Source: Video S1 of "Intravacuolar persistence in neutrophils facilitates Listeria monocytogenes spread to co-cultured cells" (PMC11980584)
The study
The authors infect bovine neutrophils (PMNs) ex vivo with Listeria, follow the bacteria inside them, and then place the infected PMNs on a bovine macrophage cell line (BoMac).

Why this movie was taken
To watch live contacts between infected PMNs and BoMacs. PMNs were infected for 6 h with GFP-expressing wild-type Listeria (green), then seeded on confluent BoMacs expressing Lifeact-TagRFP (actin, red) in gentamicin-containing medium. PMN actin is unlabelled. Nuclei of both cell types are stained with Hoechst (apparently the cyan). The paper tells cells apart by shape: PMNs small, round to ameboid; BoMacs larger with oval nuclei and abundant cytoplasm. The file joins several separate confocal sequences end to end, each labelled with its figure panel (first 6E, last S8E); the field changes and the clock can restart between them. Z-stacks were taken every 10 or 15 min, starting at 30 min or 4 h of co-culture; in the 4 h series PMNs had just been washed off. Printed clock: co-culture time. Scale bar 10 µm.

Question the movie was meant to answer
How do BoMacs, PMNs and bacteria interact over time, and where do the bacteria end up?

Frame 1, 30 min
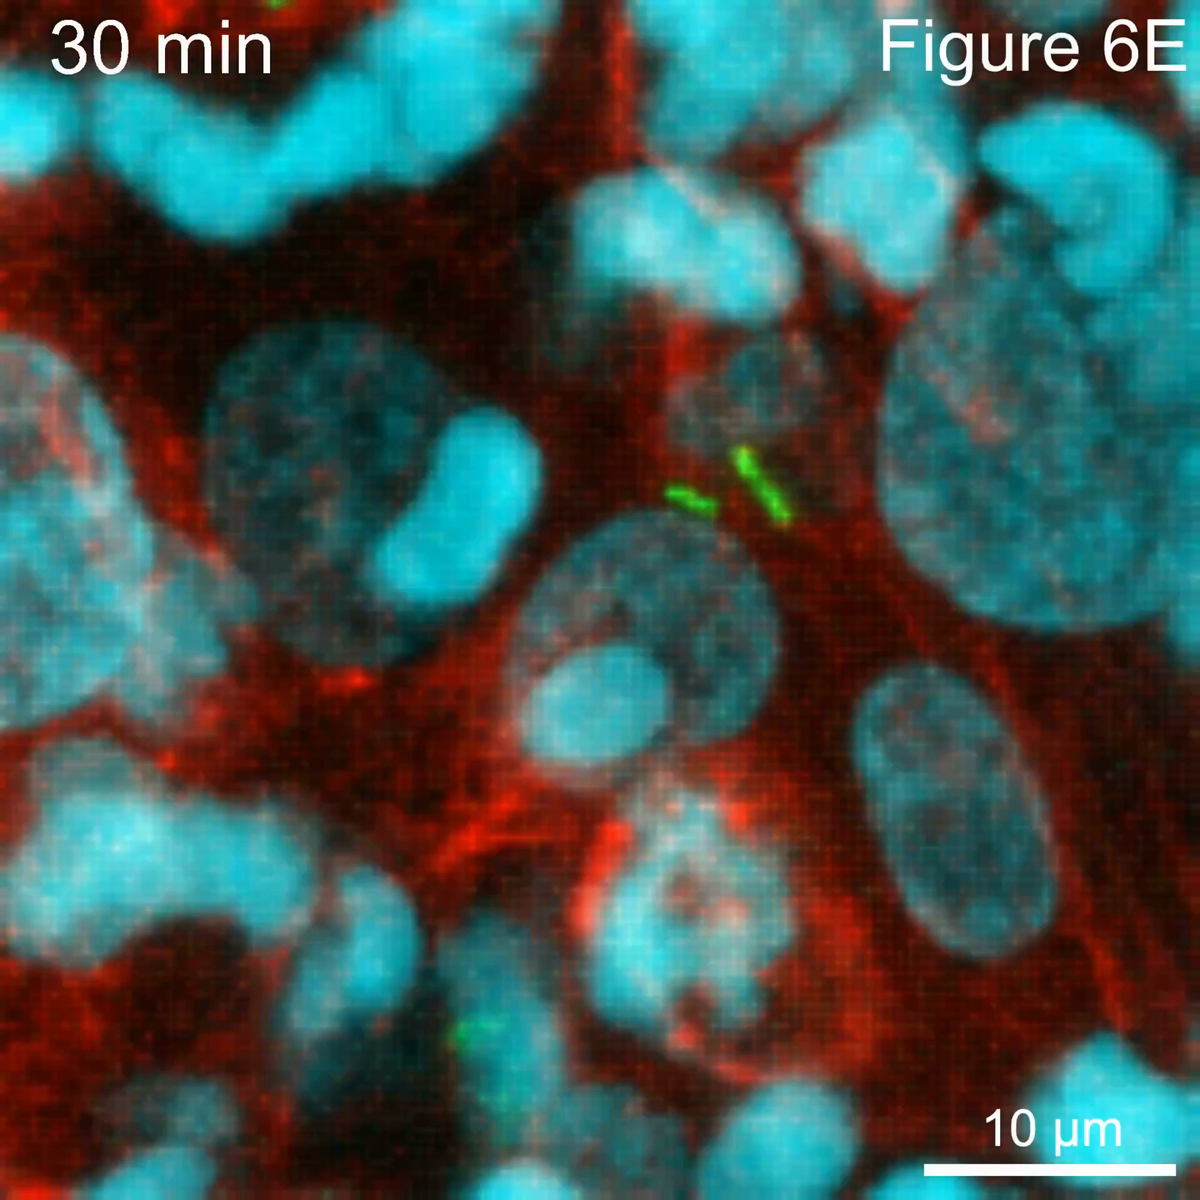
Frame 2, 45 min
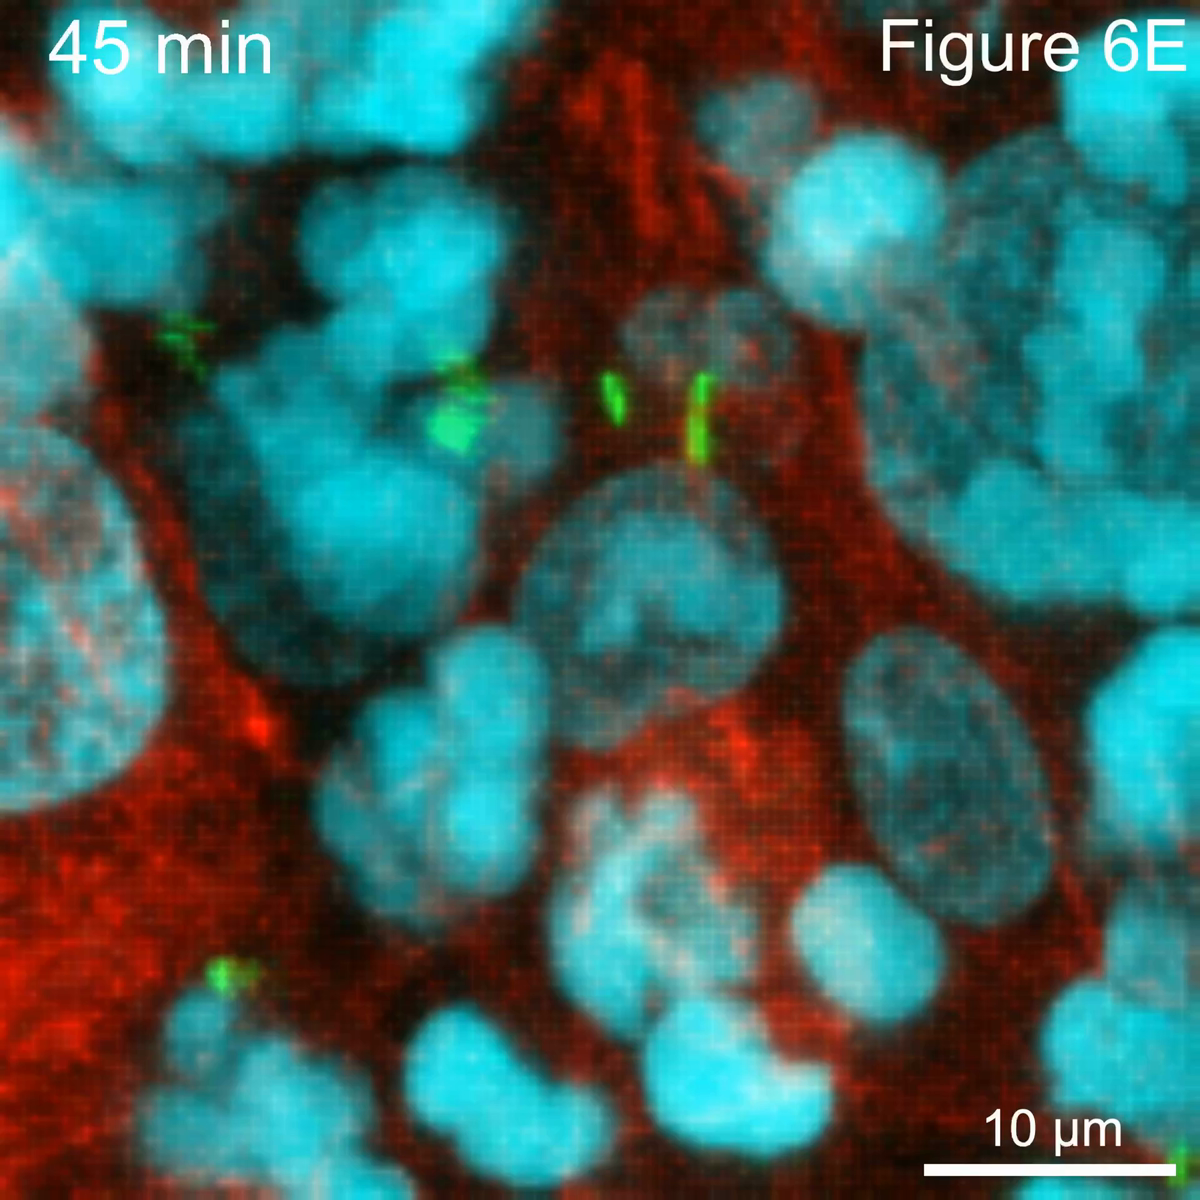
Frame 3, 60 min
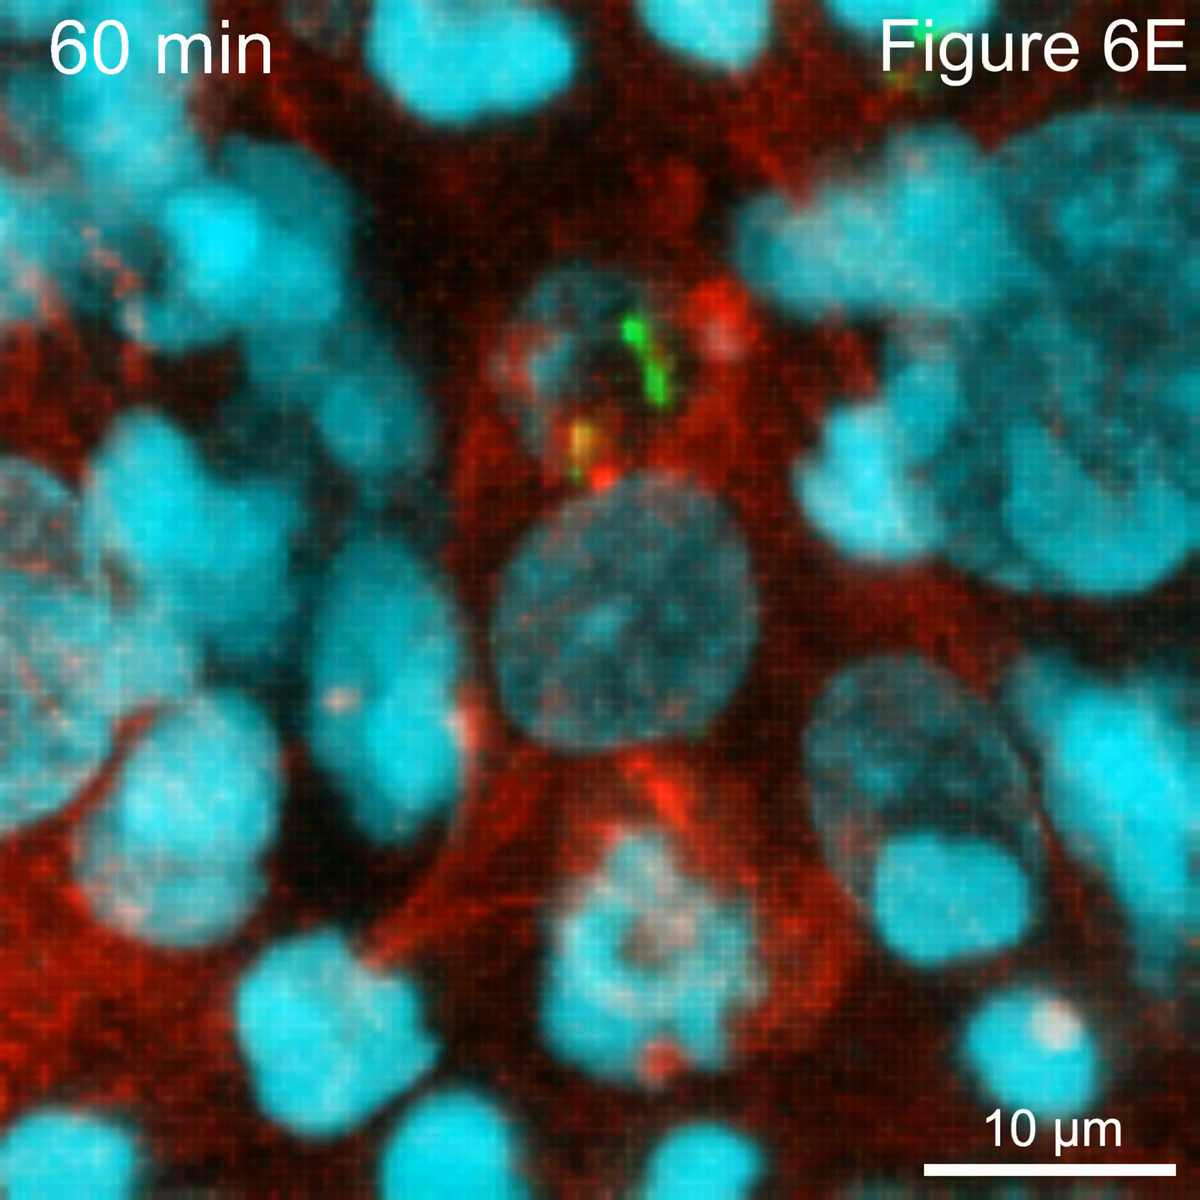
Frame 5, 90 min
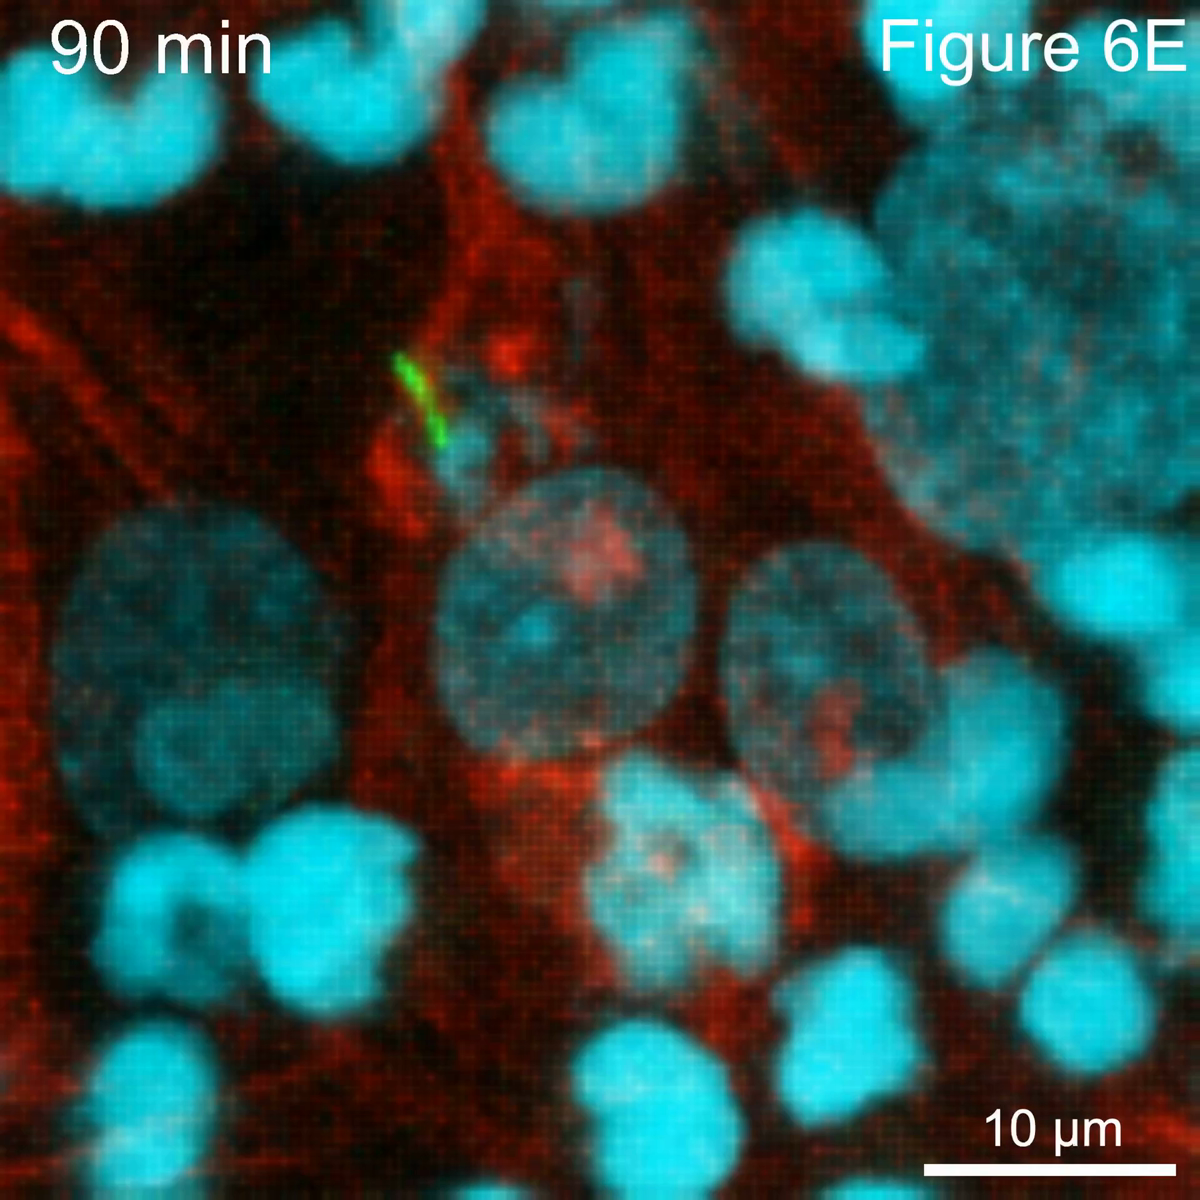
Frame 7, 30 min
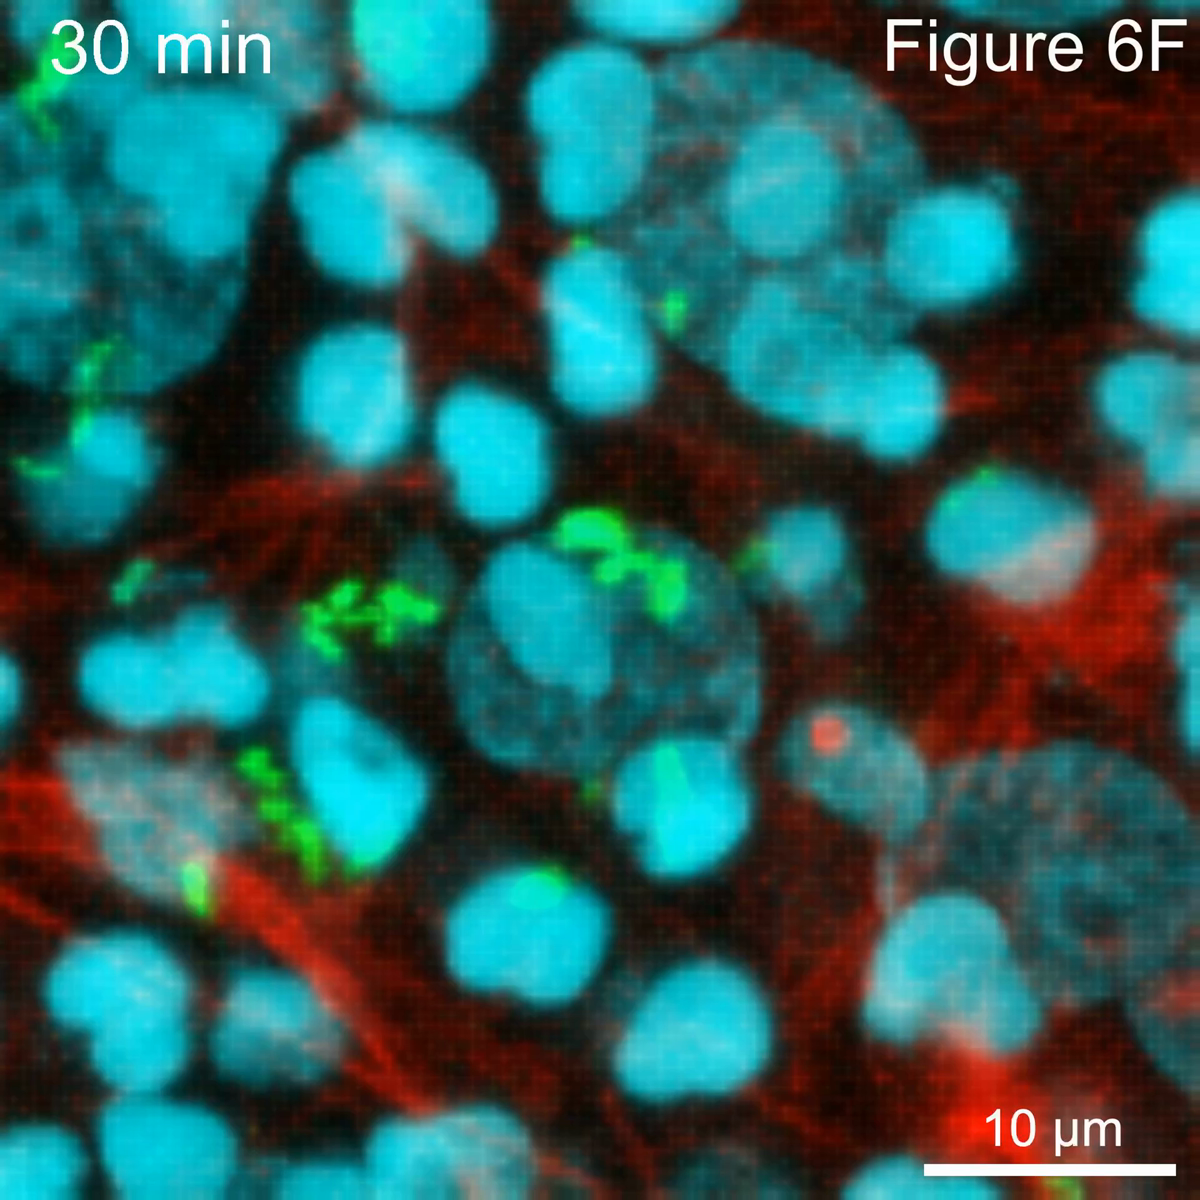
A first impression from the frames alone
A bacterium keeps GFP while the neutrophil nucleus around it is dismantled in under an hour. Seen: the pale PMN-like nucleus is a broken outline at 60 min, fragments at 75-90 min and almost gone at 105 min. The rod keeps GFP and about the same length, and moves toward the BoMac nucleus. Inference: macrophage clearance of the carrier may free Listeria from it while the bacterium stays alive but not visibly growing. The notes cover this. It is the strongest evidence for transfer, with enclosure and depth unproven.

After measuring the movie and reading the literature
Macrophage eats faint neutrophil; one Listeria stays green
In one filmed case, a bovine macrophage-line cell wraps an already faint neutrophil whose nucleus breaks into pieces, while one of its two Listeria keeps its green signal and the other loses it; the paper already shows this engulfment and the split fate of the two bacteria.

What cannot be tested comes first. The movie has no neutrophil membrane marker, death dye, acid marker or depth, and nothing that reports whether a bacterium lives. Everything below rests on 1 carrier with 2 bacteria over 6 frames.

The event itself is real. In sequence 6E a pale, two-lobed nucleus sits beside two green Listeria above the central BoMac nucleus. It is smooth at 30-45 min, a broken ring at 60, pieces at 75-90, and a clump with specks at 105 min. The longer bacterium keeps its length and peak green throughout, without saturation.

Three points need changing. First, this nucleus was faint before BoMac actin gathered round it: about a quarter of bright compact nuclei in the same frame. That comparison is rough, because the reference favoured bright nuclei and one of three objects from a looser filter was also dim. Under every mask tried, no loss of signal is resolved before 105 min. What is lost in under an hour is shape; the late fall in DNA signal may be partly overlap, and Hoechst is still visible in the published side view. Second, the bacterium moves away from the BoMac nucleus, then back. Third, its companion dims on BoMac actin at 60 min and no green is found there afterwards: 1 of 2 keeps GFP.

The best reading is uptake of a faint, probably dying neutrophil whose nucleus falls apart during wrapping. Whether the macrophage or the neutrophil's own death causes that is untested. Of three wrapped nuclei looked at by eye, two break up and one, in S8B, does not visibly do so by the end of its sequence, so wrapping alone does not predict it. The other unit that breaks up has no visible bacteria, so nothing points to Listeria. At 75 min the green bacterium lies at the edge of the cup, which may be why it stays green. Neither 'alive' nor 'freed' is shown: at 105 min it still lies beside neutrophil DNA in a red-lined pocket.

The source paper already presents this. Fig 6E shows the same cell with side views as internalisation of a neutrophil with its GFP-positive bacterium; the video legend notes enclosure from 60 min and GFP loss in one bacterium. The authors saw no transfer from internalised neutrophils to the BoMac cytoplasm. Fig S7 does not show this event. Only the state of the nucleus goes unmentioned, and fast digestion of infected neutrophils was noted for Brucella. Low interest.

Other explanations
These are not all exclusive.
1. The nucleus would have fragmented through the PMN's own death without the BoMac (about 45%). For: faint before actin arrives, no resolved signal loss to 90 min, and a wrapped PMN in S8B that stays compact. Against: shape breaks in the same frame that actin gathers.
2. Nucleus intact at another depth (about 7%). For: flattened, non-linear picture. Against: a projection covers the recorded slices, and the side views show separate pieces.
3. The green rod is outside the acid compartment, at the edge of the cup or in a late-closing pocket (about 40%). For: at 75 min it is at the margin and not surrounded by red. Against: flanked by red at 105 min; the authors call it completely internalised.
4. The second rod left the imaged volume or was hidden rather than losing GFP (about 15%). For: 15-min gaps, no positive sighting of a GFP-negative rod. Against: partial dimming at 60 min; authors read GFP loss.
5. The pale cell is not a PMN (about 10%). For: no marker. Against: two lobes, about 27 µm².
6. True transfer to the BoMac cytosol (about 7%). For: 5.5 µm from the nucleus centre at 105 min. Against: PMN Hoechst still beside it; authors saw no such transfer from internalised PMNs.

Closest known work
Nearest: PMC11980584 (source; passages and figures opened): same cell, same two bacteria, same engulfment and same GFP split. Left over: only the description of the nucleus, and that it was faint beforehand.
PMC6514781 (passages opened): Brucella-infected PMNs eaten by macrophages, 'concomitant digestion of PMNs' very fast and uneven, bacteria then replicate. Same: quick PMN digestion with bacteria persisting. Differs: Brucella, mouse cells, growth shown.
PMC2695784 (passages opened): Chlamydia-infected apoptotic PMNs engulfed within 15 min, infection passed on depending on phosphatidylserine. Differs: organism, and transfer is demonstrated.
PMC12443744 (passages opened): Francisella-infected PMNs carry infection into macrophages, with CFU growth. Differs: those PMNs are viable at uptake.
PMC8406333 (not opened; search listing): macrophages spread Listeria among placental cells; not PMN uptake.

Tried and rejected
Automatic Hoechst thresholding of the unit failed in frames 1, 2 and 5, where neighbours merge; hand masks were used and their sensitivity tested. A fairer reference for normal nuclei was tried and gave only 3 objects, one of them dim, so the 25% figure is rough. The first distances used some merged nuclear masks and were redone. The second rod could not be found as a GFP-negative Hoechst rod among nuclear fragments, although such rods can be seen in S8E. Saturation was rejected as the cause of constant green; growth was not seen. Steady approach to the BoMac nucleus was rejected. Searches for Listeria efferocytosis gave no closer Listeria-in-PMN case.

